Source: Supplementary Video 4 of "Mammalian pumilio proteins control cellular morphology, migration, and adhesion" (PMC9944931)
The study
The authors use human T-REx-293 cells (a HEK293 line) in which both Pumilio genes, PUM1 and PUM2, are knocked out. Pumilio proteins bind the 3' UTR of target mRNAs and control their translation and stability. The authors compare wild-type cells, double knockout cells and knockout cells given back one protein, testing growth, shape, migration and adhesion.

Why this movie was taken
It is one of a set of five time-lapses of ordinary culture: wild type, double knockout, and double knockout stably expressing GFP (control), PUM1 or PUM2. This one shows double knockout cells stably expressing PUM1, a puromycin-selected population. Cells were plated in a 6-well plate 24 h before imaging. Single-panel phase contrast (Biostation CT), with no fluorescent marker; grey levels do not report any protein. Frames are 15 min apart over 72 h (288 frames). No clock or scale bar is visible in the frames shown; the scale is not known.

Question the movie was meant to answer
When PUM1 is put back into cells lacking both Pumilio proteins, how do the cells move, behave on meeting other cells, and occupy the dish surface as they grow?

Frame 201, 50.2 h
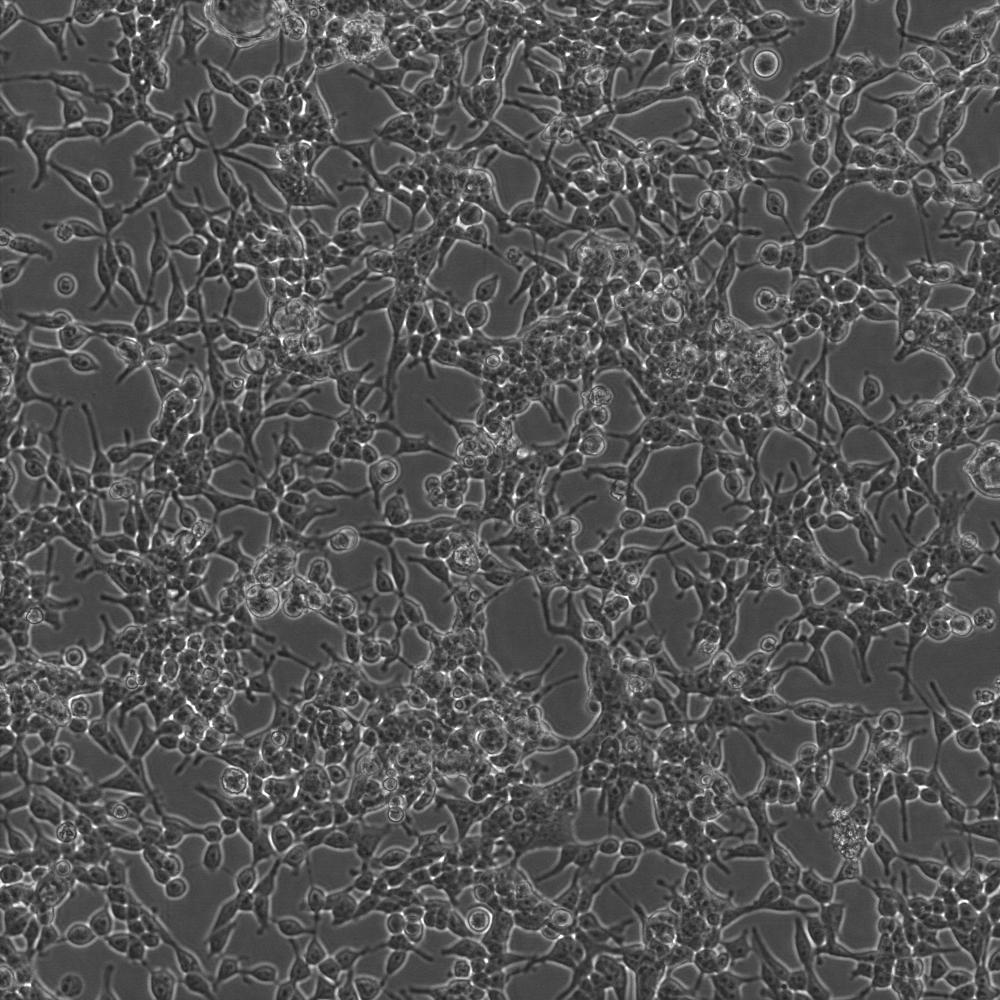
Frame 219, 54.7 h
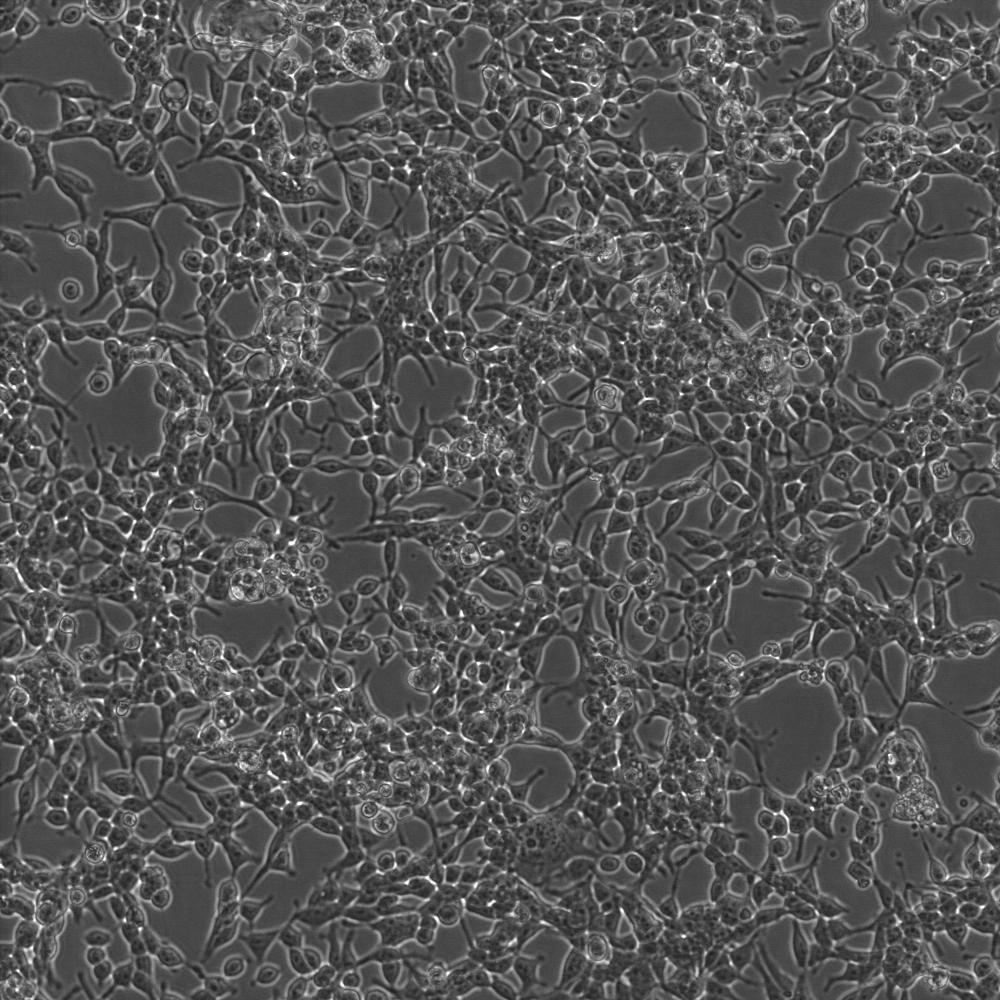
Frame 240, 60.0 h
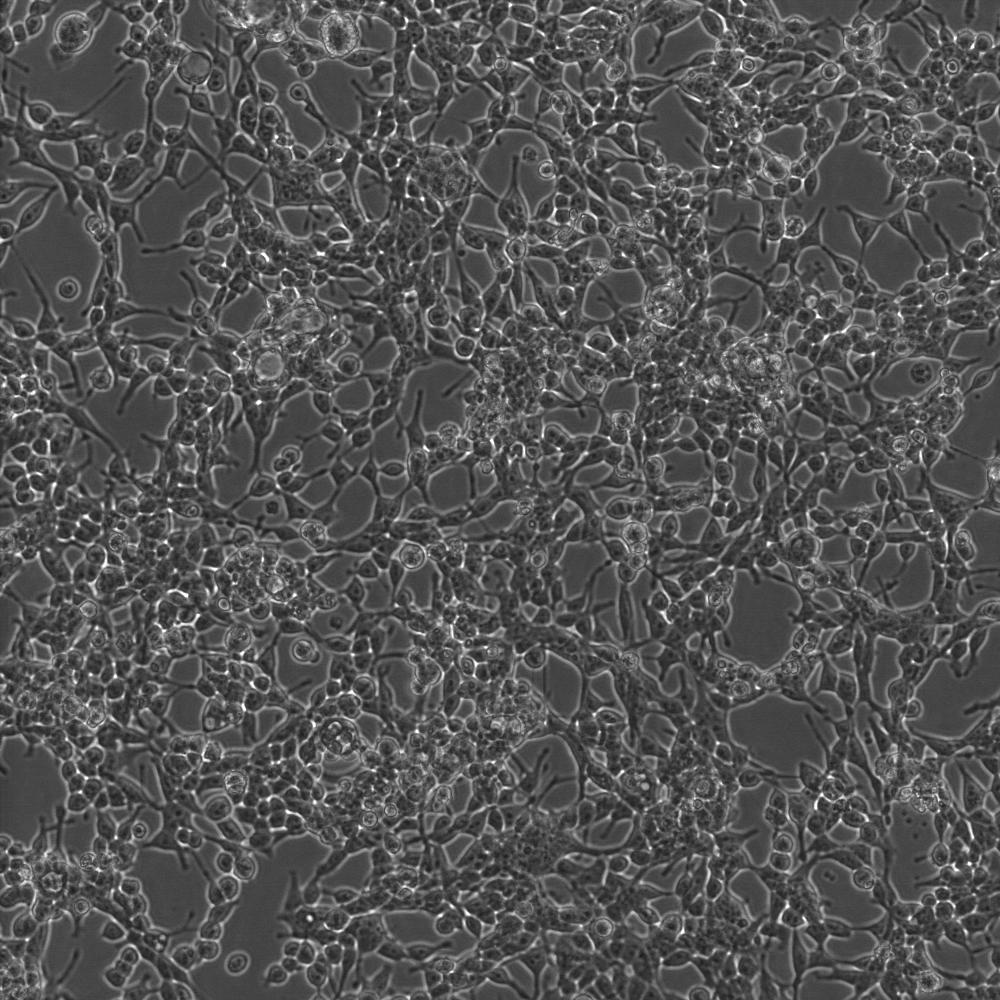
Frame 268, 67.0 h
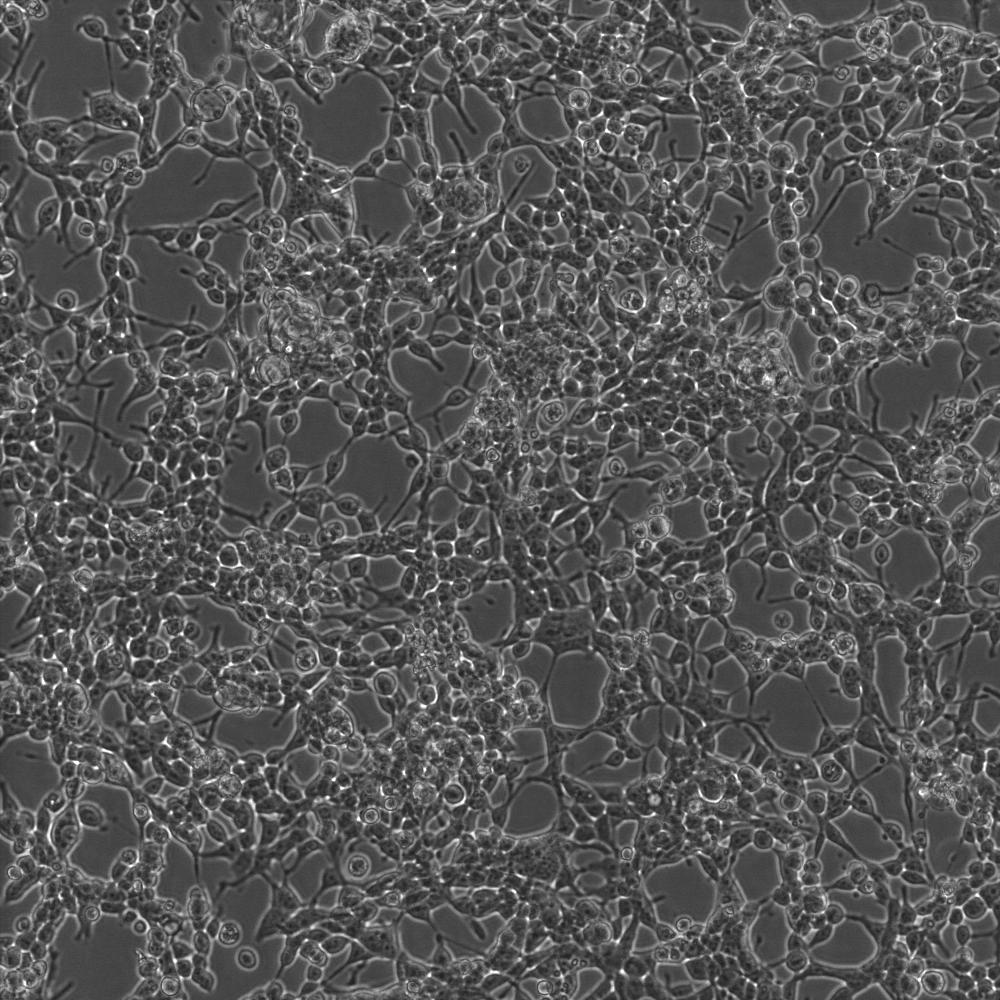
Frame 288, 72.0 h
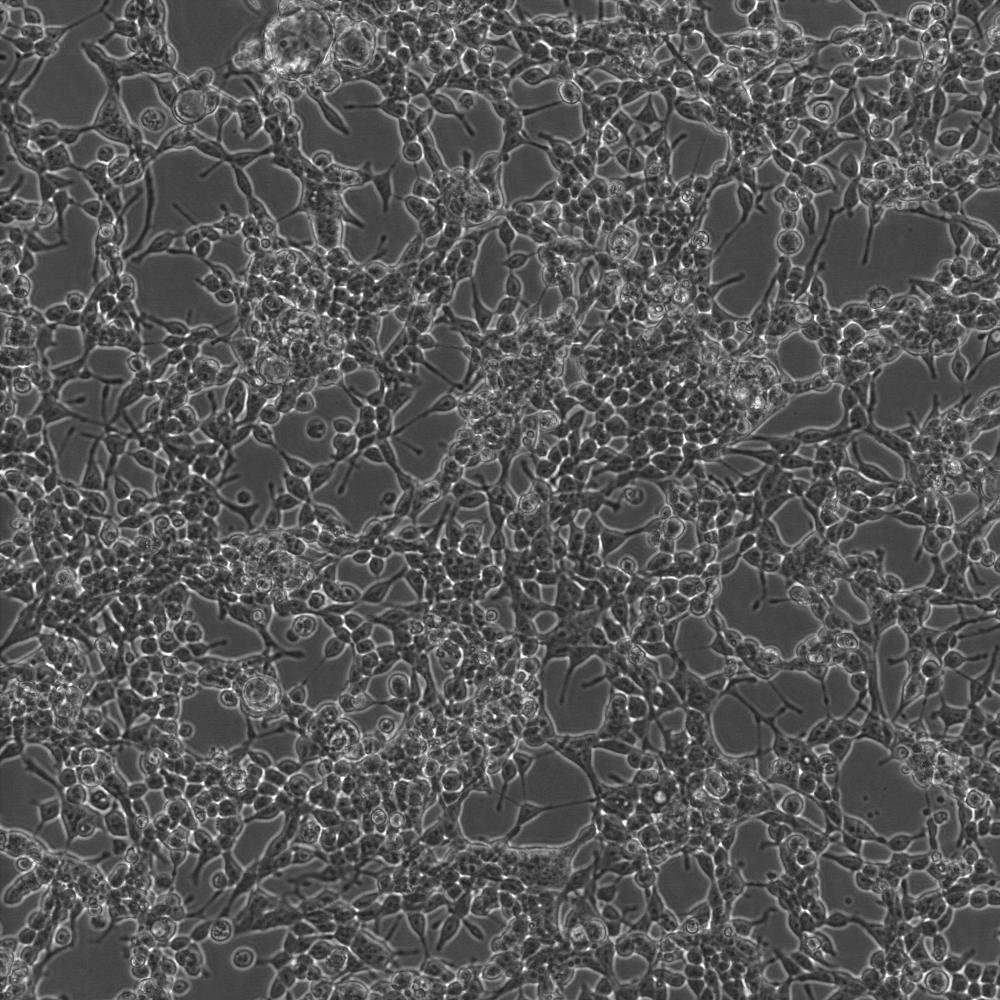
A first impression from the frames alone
Gaps appear to coarsen: small ones vanish while large smooth ones persist or widen after about 52 h. Frames: many small openings disappear by 54.7 h, whereas the largest stop shrinking near 52 h and then widen; survivors are often oval with smooth rims. Inference: there may be a critical gap size, as in dewetting of a contractile sheet, where line tension and sheet tension open large holes while crawling closes small ones. A size threshold would give a mechanical readout separating the Pumilio lines.

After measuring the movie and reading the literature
Gaps keep opening and closing; no coarsening detected
In this one film of Pumilio-less human cells given back PUM1, the sheet stops filling the dish at about 87% cover, and for the last 19 hours bare gaps open about as fast as others close, with no detectable tendency for large gaps to grow while small ones shut.

First, what could not be tested: there is one PUM1 film, with no force, myosin, growth or dose data. Cause, mechanism and any link to PUM1 are therefore untested.

Human kidney-derived cells lacking both Pumilio proteins grow in clumps; giving back PUM1 lets them spread into a near-continuous sheet. The first reader saw small gaps vanish and large smooth ones survive and widen after about 52 h, and proposed a critical hole size, as in a contractile film that dewets.

The pause is real in this film. Bare dish shrinks steadily, then stays near 13% from 52-53 h to the end, at 3 of 3 segmentation thresholds. Small gaps are lost far more often than large ones, and single holes open: one grows from almost nothing to large in about six hours.

Widening of large gaps as a class is not supported. The largest shrink on average, and growth is clearly above zero in 0 of 6 size classes. Coarsening should make the film differ from itself played backwards. With a bootstrap over 16 tiles, 18 of 18 forward-backward comparisons are compatible with no difference, while a synthetic film with strong coarsening differs clearly. Six of 17 large early gaps later had their ground wholly covered, and 5 of 15 large final gaps stand on ground that had been wholly covered.

Evidence against my reading: the intervals are wide, and for gaps above 1500 px the point estimates lean slightly towards persistence. Weak coarsening is not excluded. Eleven of 17 large gaps were never wholly covered in the window.

The best reading is roughly balanced turnover: cells keep exposing and covering dish at similar rates, and small gaps are short-lived. Why net filling stops is open; packing, piling and slower growth all fit. Surface defects are unlikely as the main cause, since 2.3% of the final bare ground was bare throughout.

The flat plateau appears in 0 of 4 other films. Wild type passes the same bare fraction and nearly closes; the PUM2, GFP and knockout fields are still filling.

I opened all five main figures. The source plots mean hole size up to 80% confluency and says rescues fill more slowly than wild type; Supplementary Fig 3B, on hole number, could be read only as a legend. Of the papers I opened, the nearest models monolayer holes that open and heal. What is left is a modest new case: measured gap turnover in one field. The size threshold should be dropped unless replicates show it.

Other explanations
(1) Dewetting with a critical gap size that widens large gaps (first reader), about 7%. For: closure depends on size; holes open with smooth rims; weak lean in a check. Against: growth not clearly above zero in 0 of 6 size classes; gaps >6000 px shrink; no forward/backward asymmetry. The hole in a check began small. (2) Weak coarsening without a threshold, about 15%: not excluded by a check. (3) Local tension opening single holes, compatible with turnover, about 35% as a contributor: thin taut strands across 2 of 2 holes inspected closely; crawling apart could look the same; no force data. (4) Surface defects as main cause, under 5%: 2.3% of final bare area was bare throughout; place memory is about twice chance at 18 h. (5) Slowed growth or exhausted medium causing the plateau, about 40% as a contributor: the blob count flattens; WT nevertheless closed. (6) Segmentation artefact, about 5%: 3 of 3 thresholds agree; the 300 px cutoff inflates small-gap loss in both time directions. Rivals 3 and 5 overlap with the best explanation, so these do not sum to 100%.

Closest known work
Nearest opened: PMC13469578 (passages). Same: a model of cell monolayers whose holes open, heal or persist; cites holes in MDCK on soft gels. Differs: simulated epithelial sheet starting confluent, low friction; here a HEK293-line culture that never became confluent. Left as new: only a measured, roughly balanced gap turnover in 1 PUM1-rescue field. PMC9944931 (source, opened): same cells and hole-size metric; no per-gap fates found. PMC10008632 (opened, passages): contractile smooth-muscle sheets open holes by fracture and dewetting, then form 3D clusters; closest to the first reader's mechanism; here bare area stays flat. PMC4309897 and PMC4510701 (only abstract openings seen): gap closure by cable and crawling. Douezan 2012 and Perez-Gonzalez 2019 not opened, seen as references; search for active wetting found nothing relevant.

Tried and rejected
Growth threshold by size (no class with growth clearly above zero). Widening read from final outlines (chosen at the end, so a rise is guaranteed; start outlines show the mirror fall). Clock-time comparison with WT (frame interval doubtful). PUM2 large-gap means (dominated by merging). Blob count as density (unvalidated). Not run: myosin inhibition, traction, rim-curvature against growth, replicate PUM1 fields (not supplied).

